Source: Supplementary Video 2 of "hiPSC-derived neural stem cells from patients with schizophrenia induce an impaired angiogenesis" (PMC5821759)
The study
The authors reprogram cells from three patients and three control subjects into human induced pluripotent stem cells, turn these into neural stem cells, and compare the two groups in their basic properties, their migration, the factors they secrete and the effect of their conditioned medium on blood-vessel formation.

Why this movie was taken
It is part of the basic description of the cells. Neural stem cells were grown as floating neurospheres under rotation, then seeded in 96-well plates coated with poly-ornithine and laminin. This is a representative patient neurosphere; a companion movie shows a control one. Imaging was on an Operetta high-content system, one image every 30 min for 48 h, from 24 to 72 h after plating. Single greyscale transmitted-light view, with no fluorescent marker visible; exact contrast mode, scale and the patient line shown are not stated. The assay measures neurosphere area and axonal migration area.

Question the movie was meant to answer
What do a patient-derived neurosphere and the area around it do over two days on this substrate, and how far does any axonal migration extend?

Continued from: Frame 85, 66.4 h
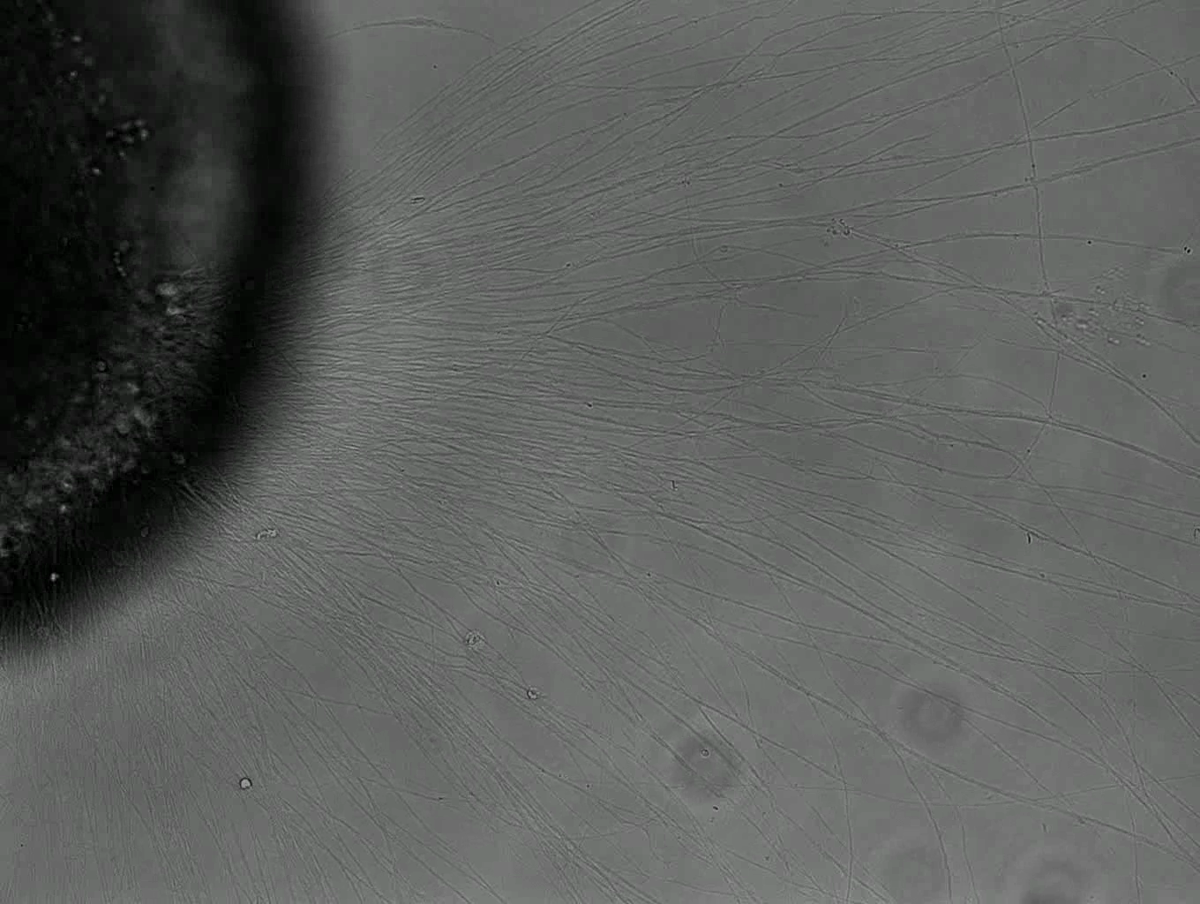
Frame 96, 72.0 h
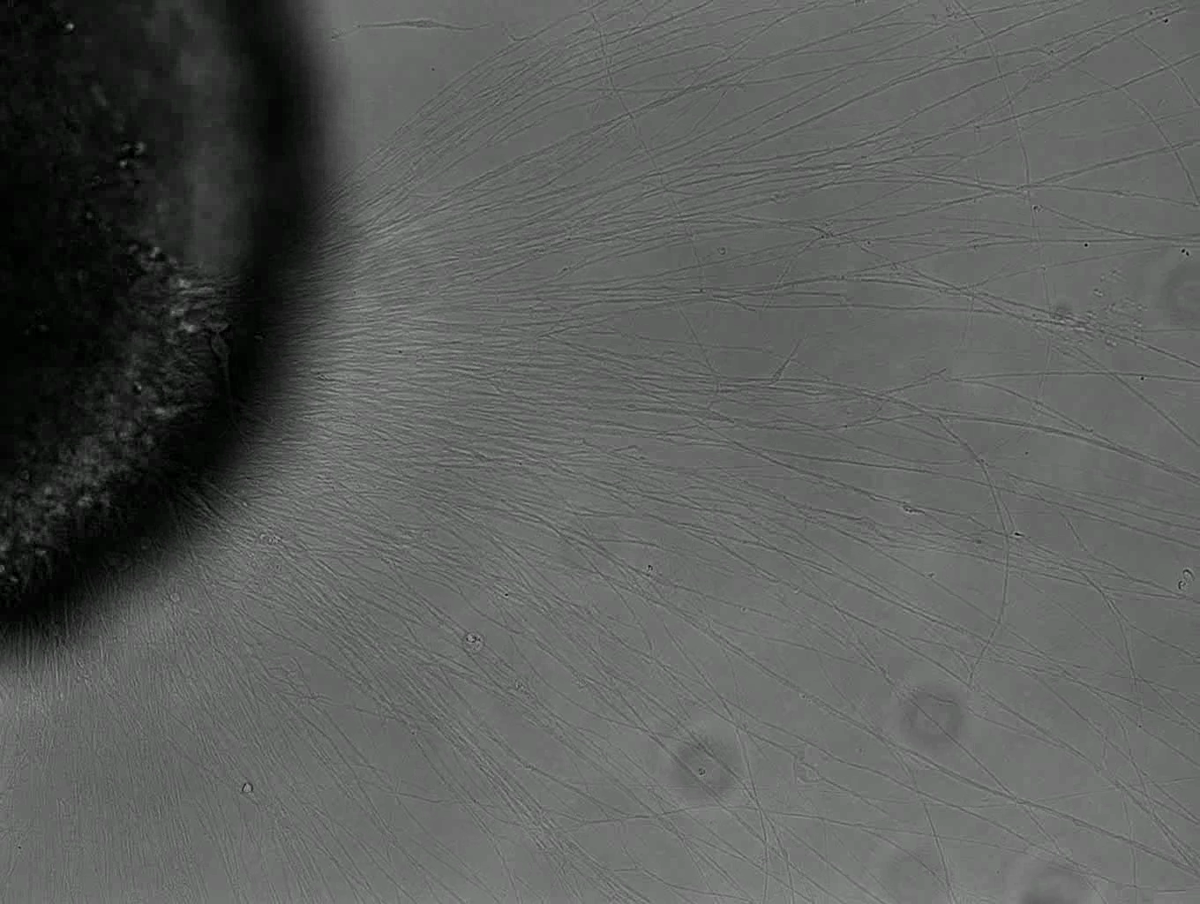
The neurosphere ends the movie extending neurites far more than dispersing cells: its arbor keeps bundling and rearranging while the margin creeps out only slightly. Upper-flank neurites gather into thicker bundles, probably by zippering. The long fibre crossing the outer array loses contrast but can still be traced along much of its length. A second one nearer the sphere grows across the upper-flank neurites from about 68 h until it passes the field's edge, and a curved one extends lower down. Some cones therefore cross established shafts rather than follow them.

At the sphere's edge, a spindle-shaped cell with a process running along the margin becomes distinct from about 70 h, where an oval body with a similar process has lain since about 64 h. It is probably the same cell, reshaping or coming into clearer view as the rim thins, and it has not left the sphere. The swelling above the upper flank stays in place between two long processes. A bipolar cell body and a lasting varicosity both fit, and only a nuclear stain would decide.

Over 48 h, this patient sphere's outgrowth exceeds the field. One sphere cannot show whether that is unusual.

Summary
Cells at the base of the laminin-attached neurosphere send out long, thin processes, probably neurites, led by growth cones that likely pull on laminin through integrins while microtubules fill the shaft. At 24 h the sphere was compact, with one process clearly on open substrate. By 30 h several sites along its margin had launched fibres, the uppermost visible margin followed near 31 h, and by 36 h dozens fanned out, each tip advancing, pausing or turning on its own schedule. By 42 h the longest fibre reached the field's edge, and by 48 h the fan had become a dense brush. From 54 to 60 h, many tips left the field while later neurites ran alongside earlier ones, probably through adhesion and guidance by existing shafts. Until 72 h the arbor filled in and bundled while turned neurites grew across it. The sphere's margin crept out by about a tenth of the field's width at most, roughly four to six widths of the isolated cell's body. No cell body clearly left it; one swelling on the uppermost fibre may be an exception. The isolated cell beside it probably died near 46.5 h.

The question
The movie answers partly. It shows clearly that this patient-derived sphere converts nearly empty laminin into a dense, bundled arbor while its body spreads little (compare 24.0, 36.1, 48.3 and 72.0 h). It gives only a minimum reach: one fibre reaches the far edge by 42.2 h and many do by 60.4 h, so the final extent lies outside the view. Part of the sphere is also outside, so its full area cannot be measured, and at least one neurite in the outer field grew in from beyond it. "Axonal migration" here is process extension; axon identity is unproven without markers, and the dark rim could hide short soma movements. The companion movie, described as a control, starts at 24 h with a dense arbor spanning much of its field, and cell bodies appear outside its sphere by 72 h. Its framing differs and its listed title names a patient sphere, so this pair cannot establish a group difference.

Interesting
First, growth cones pause independently: one fibre stalled for about 10 h, until 52 h, while its neighbours advanced, then grew again. Local adhesion or cytoskeletal supply may set the pace. I am confident of the pause, not of its cause; imaging labelled actin and microtubules, with varied laminin density, would test it.

Second, neurites retract and may pull loads. The lowest fibre withdrew by at least a sixth of the field's width at 45–46 h, a particle travelling back with it, and regrew within about two hours. A loose V-shaped fragment touched by neurites pivoted from about 49 h and was out of view by 60.9 h. I am confident of the retraction; traction on the fragment is a guess, since flow could move it. Traction-force microscopy, laser cutting of neurites and myosin inhibition would help.

Third, the swelling on the uppermost fibre stayed compact for over a day and a half: it moved out, grew a third arm, returned toward the sphere by 57 h and stayed bipolar. It may be the only soma to leave, or a lasting varicosity that began as a growth cone. Apart from its fibre, the uppermost visible margin stays nearly bare at 72.0 h, so neuronal progeny or basal contact may be patchy. Nuclear and βIII-tubulin staining of the whole sphere would test both.

